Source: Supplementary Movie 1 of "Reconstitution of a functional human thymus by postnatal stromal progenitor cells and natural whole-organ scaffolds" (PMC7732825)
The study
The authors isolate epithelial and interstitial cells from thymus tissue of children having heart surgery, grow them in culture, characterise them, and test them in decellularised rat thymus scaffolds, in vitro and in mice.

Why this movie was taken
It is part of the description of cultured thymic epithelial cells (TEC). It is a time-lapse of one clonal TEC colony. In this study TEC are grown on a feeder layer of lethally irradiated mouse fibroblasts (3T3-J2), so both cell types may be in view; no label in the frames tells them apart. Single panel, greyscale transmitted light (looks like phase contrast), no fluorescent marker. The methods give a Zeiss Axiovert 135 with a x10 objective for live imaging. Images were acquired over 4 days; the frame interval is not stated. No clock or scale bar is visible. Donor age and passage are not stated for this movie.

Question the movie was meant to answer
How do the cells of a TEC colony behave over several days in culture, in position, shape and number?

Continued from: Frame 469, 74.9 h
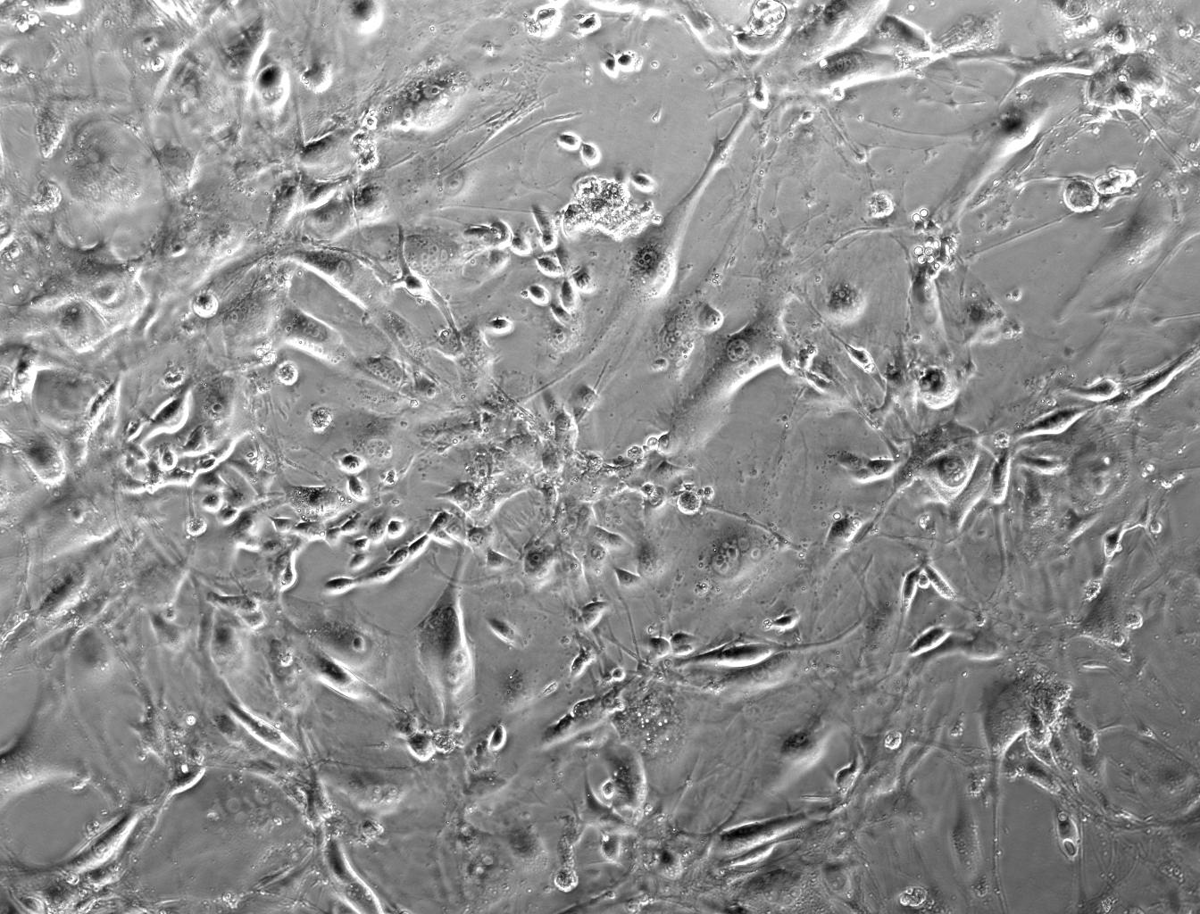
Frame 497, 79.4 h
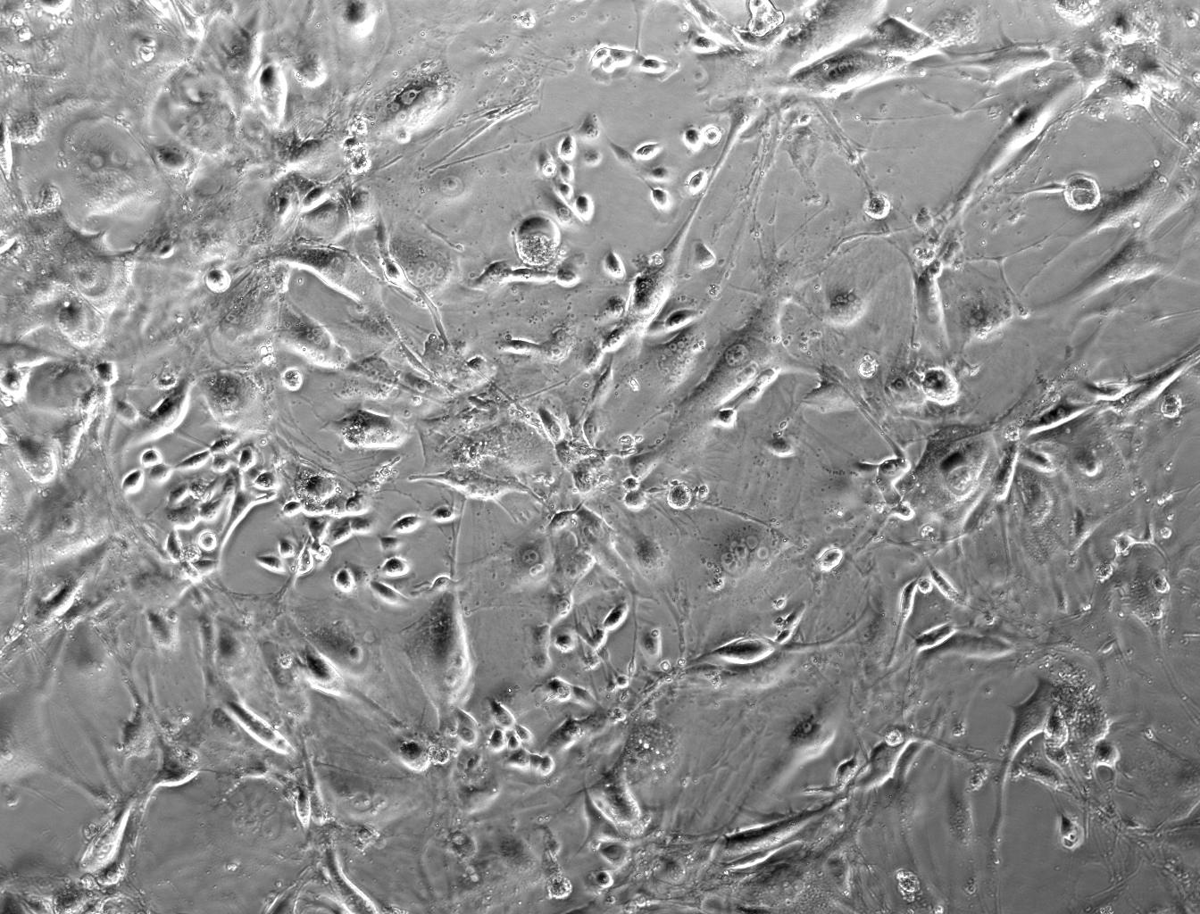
The candidate TEC keep reorganising within minutes to hours, still without a sheet. Their margin chain opens into a loop across the flat area by 75.7 h, breaks into shorter chains, then packs into a rounded cluster by 78.6 h and loosens toward the branched side by 79.4 h. Other cells crawl to the far side of the column-shaped feeder and group near its foot. Strong traction with rapidly remade contacts still fits. Dense groups now coexist in these areas and in the upper one, and division helps to fill them: in the upper group a cell that is a sphere at 76.5 and 76.8 h is two cells at 77.1 h. Some migration from outside remains possible.

The large upper granular mass compacts into a sphere by 76.3 h, sheds its rough surface and becomes a swollen, vacuole-like body. This suggests a dying, blebbing cell ballooning as its membrane fails, so my settled-debris reading now looks less likely. Below, a flat feeder beside a granular body contracts by 77.9 h and their outlines merge; uptake or simple overlap could explain that. The distant sphere loses its granular neighbour but stays round, favouring lasting arrest.

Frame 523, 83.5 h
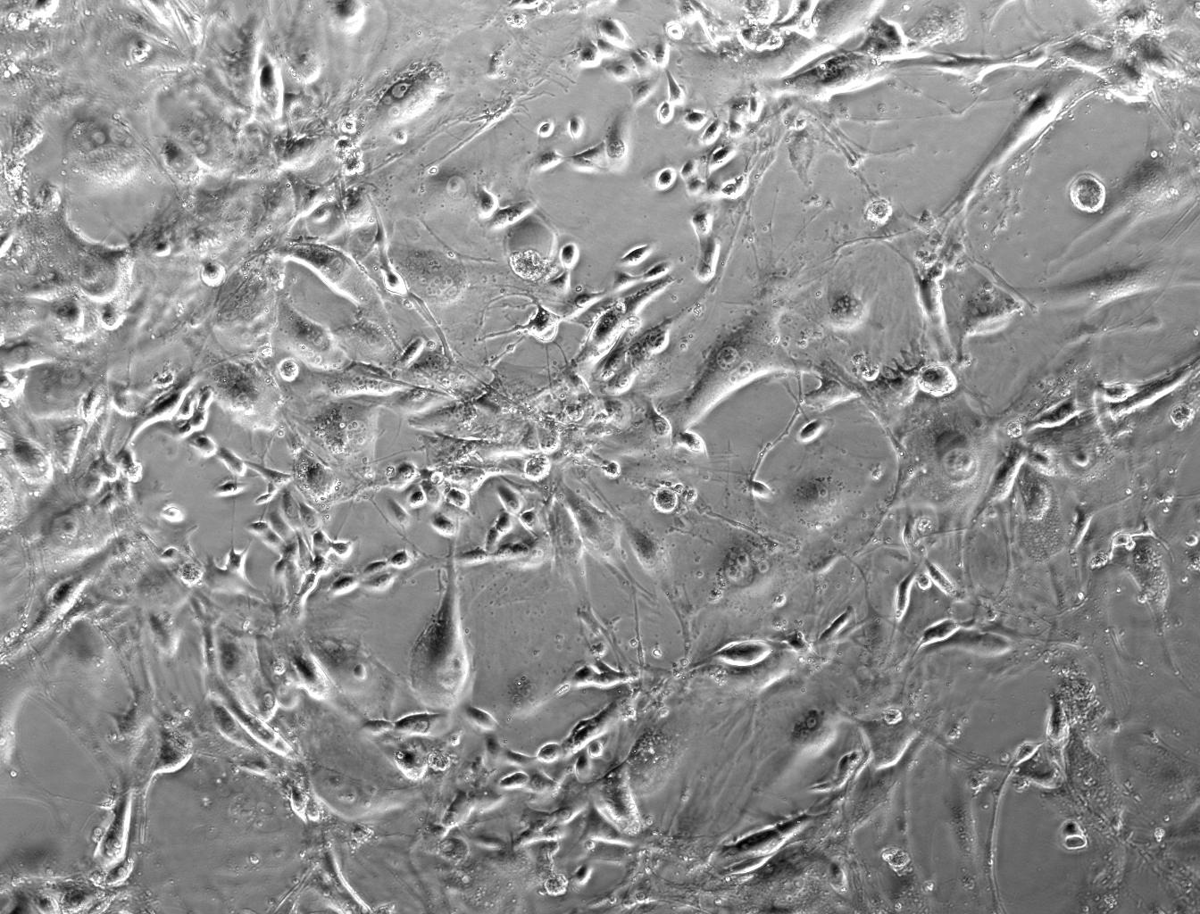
Feeder cells are still losing their grip while the candidate TEC circulate among them. Below the swollen, vacuole-like body, a flat feeder is spread at 82.1 h but by 82.9 h has collapsed into a small dark body with long radiating fibres, and it is unchanged at 83.5 h. Actomyosin pulling against failing adhesions would leave such retraction fibres. No dense crowd covers it beforehand, so radiation damage may suffice, although migrating cells could have strained it. The spindle beside the upper cluster also loses its long upper process between 80.0 and 80.8 h, and small cells later lie parallel along its former path. The column-shaped feeder draws out into a teardrop with a thin tether.

TEC in the flat area pack along its upper margin by about 81.4 to 82.1 h, then loosen into chains. Others line the teardrop's foot, while the upper group spreads farther up. Small cells press against the vacuole-like body from 80.8 to 82.1 h, yet its granular contents persist, again arguing against rapid engulfment. Division goes on among the crawling cells: one near the margin of the flat area rounds by 81.3 h and is a pair at 81.6 h, and an isolated sphere at 82.6 h is two small cells at 82.9 h.

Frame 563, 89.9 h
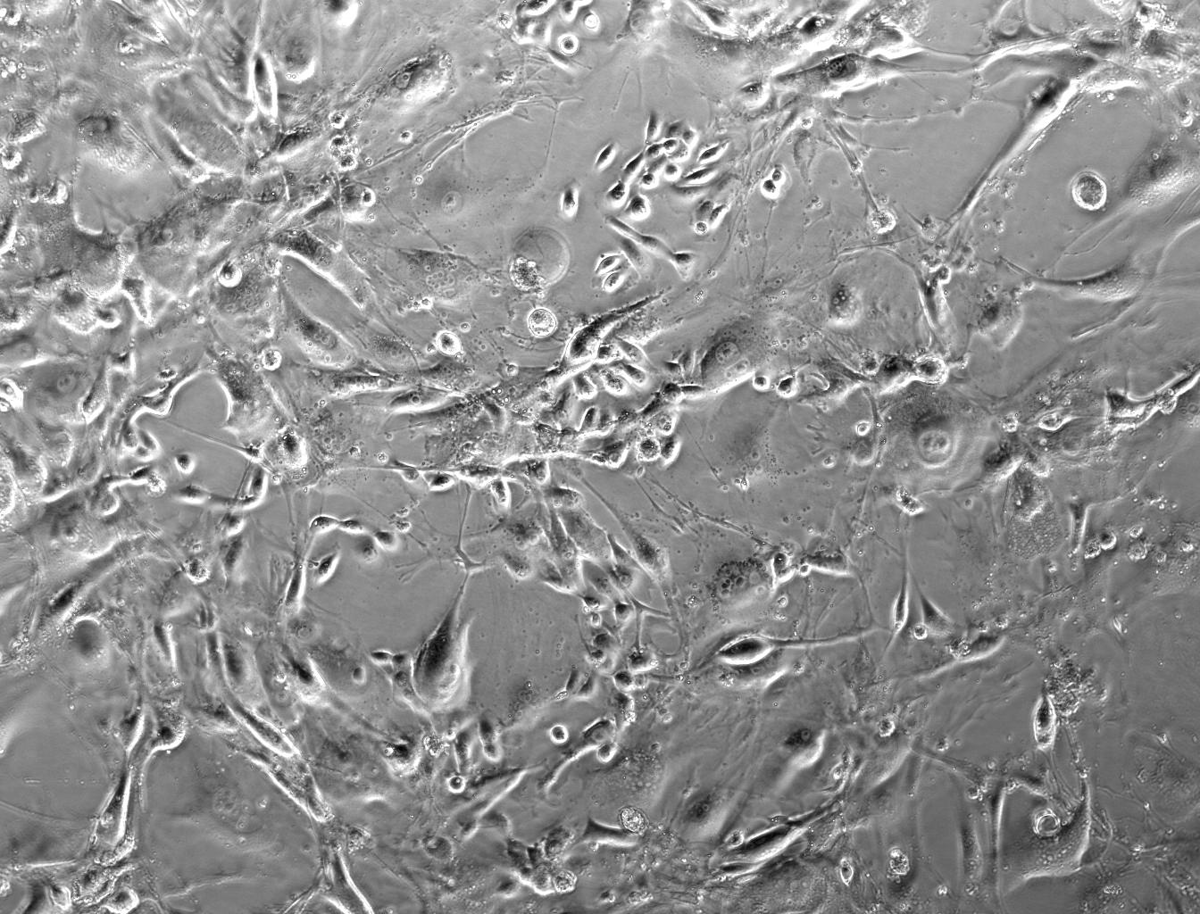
The candidate TEC again circulate as separate groups of individual crawlers, and the feeder they crowd survives. One group leaves the flat area's upper margin, packs around the teardrop feeder by 85.6 h, passes to its other side and by 89.9 h lines the border, leaving the open surface nearly bare. The teardrop keeps its body and tether, so crowding alone does not kill. Another group gathers to one side of the central spindle by 86.7 h, then packs against it; the upper cells form a loose cluster. Brief contacts plus edge guidance still fit and no sheet forms. Cells still divide while dispersed: one crawling alone rounds at 86.7 h and is cleaved into two lobes at 87.0 h, and another beside a feeder margin splits between 89.0 and 89.3 h.

Feeder-like cells fail without dense crowds. The collapsed body with radiating fibres is a round, refractile, granular sphere by about 86 h, probably fully detached. A thin spindle nearby, intact at 87.8 h, is a knot of blebs at 88.8 h and one small round body at 89.9 h. That speed suggests apoptosis, though mitotic blebbing is not excluded.

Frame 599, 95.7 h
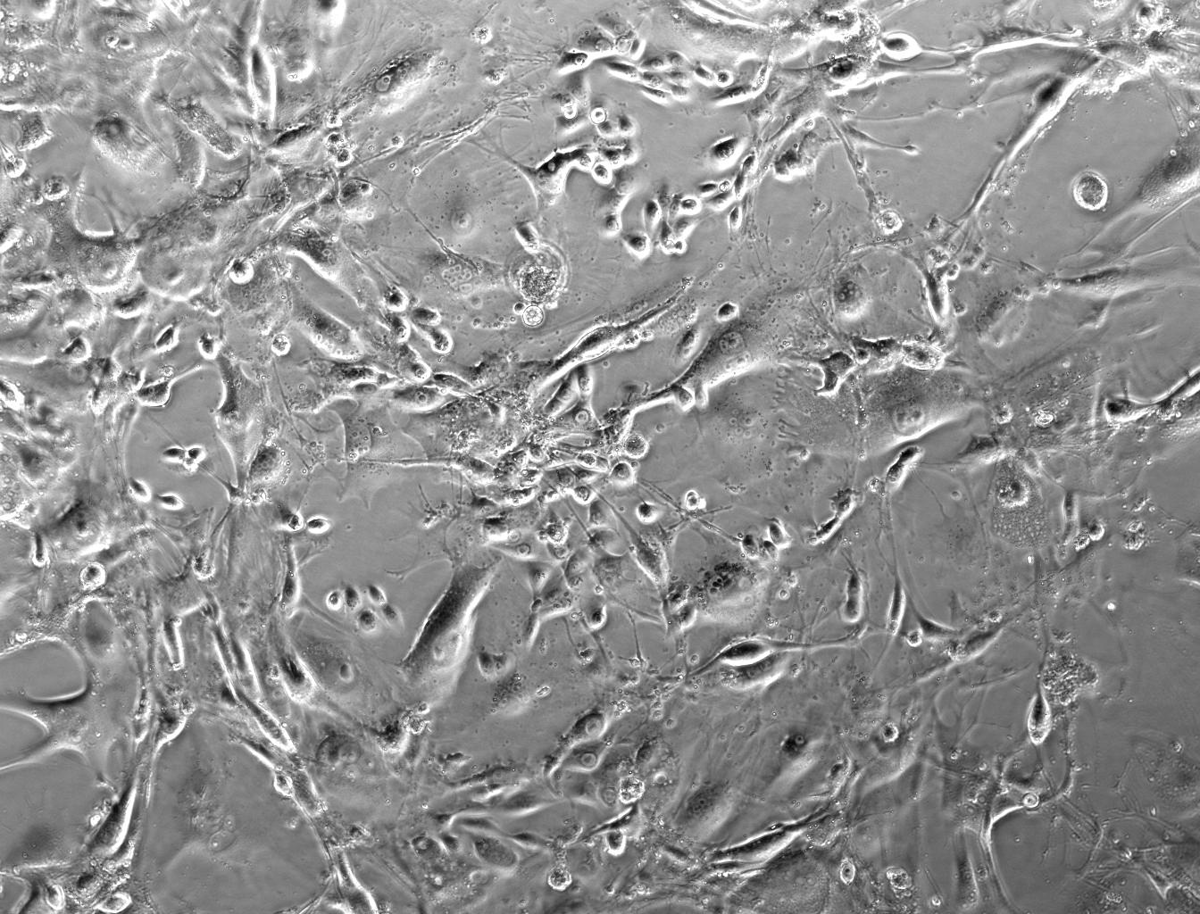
The candidate TEC keep crawling, regrouping and dividing to the end of the movie without forming a sheet. The upper group packs against the strand beyond the central spindle by 91.8 h, scatters within an hour, climbs into a dense cluster by 94.7 h, then opens into curved chains. Some cells beside the spindle leave, and about six gather on the flat area by 95.7 h. Traction still exceeds cohesion. Small cells now fill far more territory than at the start. Multiplication explains at least part of this: near the central spindle a sphere at 92.5 h is two joined lobes at 92.8 h, and in the upper group a cell that is round at 95.4 h is two small touching cells at 95.7 h. Some immigration remains possible.

The feeder layer is failing, probably from its own tension. From 91.8 h smooth, curved gaps open in a thin feeder region far from these groups, and a cell on the opposite side leaves fibres. The teardrop feeder, however, loses its tether and broadens, so its narrowing was reversible. The detached granular sphere vanishes by 90.9 h, by floating off, breaking up or uptake. The distant sphere has stayed round for about 37 hours, ruling out ordinary mitosis.

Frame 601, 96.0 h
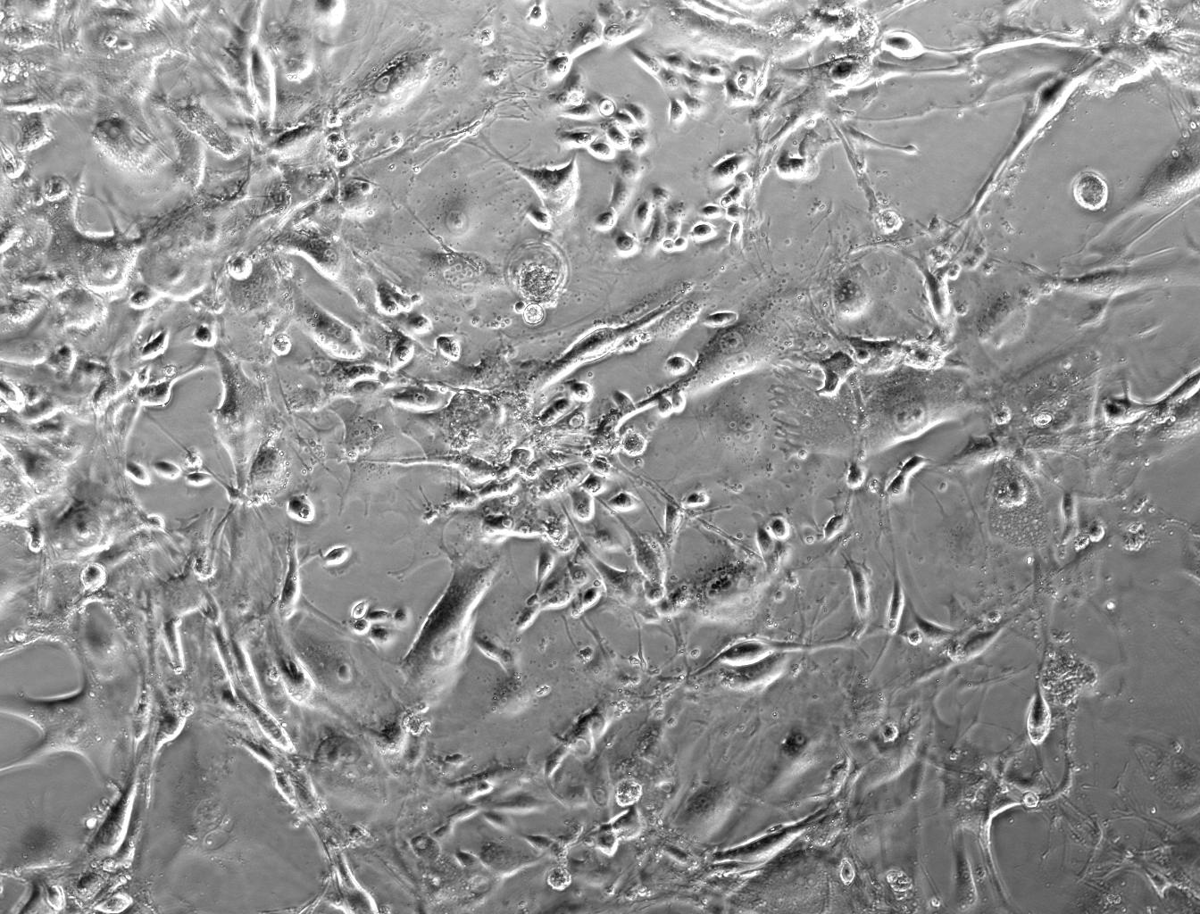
The candidate TEC are still remodelling their contacts as the movie ends, and even this roughly twenty-minute step is long enough to rearrange them. Small cells lining a dark feeder-like cell in the upper group leave its edge and join a looser cluster nearby. That cell now shows a triangular body with concave edges, suggesting actomyosin tension between anchored corners; it may have spread or simply been uncovered. The curved chain beside it opens into separate, roughly parallel cells, while the group on the flat area tightens. Neighbouring groups therefore loosen and gather at once, which favours local encounters over a culture-wide signal. In the upper group the two small daughters of the cell that divided just before stay in contact.

The feeder gaps, the swollen vacuole-like body and the distant sphere barely change, so slow feeder failure contrasts with rapid TEC crawling. Over four days the movie shows high motility, constant shape change and multiplication by visible divisions, but no lasting sheet.

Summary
Human TEC grow here on growth-arrested mouse feeder cells, which provide a surface and probably matrix and growth factors. At 0 h the likely colony is one compact clump of roughly eight to ten small cells packed against a narrow feeder. Most of it stays together until about 9 h, then breaks up into small cells that crawl individually by about 11.5 h. From then on these candidate TEC repeatedly gather, form chains and scatter, often within one to two hours. Traction probably outpulls weak, rapidly remade contacts, while feeder borders or matrix strands appear to guide movement. They divide as they go: single cells round up and are replaced within about twenty minutes by two smaller ones, first clearly at 11.8 to 12.2 h and still at 95.4 to 95.7 h. Small cells are sparse and chained at 32 h, denser around central borders by 57 h, and spread across several territories by 74.9 and 96 h. Meanwhile the feeder deteriorates: some cells contract reversibly, one beside the flat area collapses to residue between about 67.5 and 72.2 h, and curved gaps open from 91.8 h. No lasting sheet forms by 96 h.

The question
The movie answers most of this. For position and shape the answer is clear: colony cells do not keep fixed neighbours but crawl, switch between round, teardrop and elongated forms, and regroup, as shown by chains at 32 h, border crowding at 57 h, separate groups at 74.9 h and the upper cluster at 96 h. For number it is also clear that the cells multiply. Rounding followed by two daughters is seen at 12.2, 24.3, 29.8, 40.3, 43.5, 49.6, 60.2, 64.6, 69.4, 77.1, 82.9, 87.0 and 92.8 h, among others. Compact moving cells detected in the colony's territory, a count that includes some feeder cells and debris, rise from about 36 in the first ten hours to about 74 at 40 to 45 h and about 135 after 86 h, while a corner with mostly feeder cells stays between about 4 and 14. Some immigration is not excluded, since cells move too far between frames to build full lineages. Single-cell origin cannot be shown, and TEC identity rests on size, division and behaviour, without a marker. It fits other work in which some human thymic clones form highly mobile 'scattered' colonies and most cultured TEC lack EpCAM (PMC10957394).

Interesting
First, the cells revisit the same feeder borders, notably around the flat area (53 to 61 h), then leave. Matrix tracks or stiffness might steer them; I am moderately sure of the pattern, unsure of the cause. Tracking nuclei on patterned laminin or gels of defined stiffness, with E-cadherin blocked, would test this.

Second, small cells crowd damaged feeders and granular bodies. Some bodies persist (49.6 to 51.4 h), while one collapsing feeder disappears among them (70.7 to 72.2 h). Displacement, debris uptake or coincidence are all possible; my confidence is low. Labelled feeders, a pH-sensitive debris dye, and keratin and CD45 staining would separate TEC from phagocytes.

Third, one distant feeder-like cell stays round from 58.4 h to the end, about 37 hours, whereas dividing TEC stay round for only about twenty to forty minutes. Another feeder-like cell apparently pairs and respreads near 40 h. Irradiated cells may differ in mitotic entry and arrest; I am sure of the long rounding, not its cause. Histone-reporter feeders with a death dye, imaged without TEC as well, would test this.

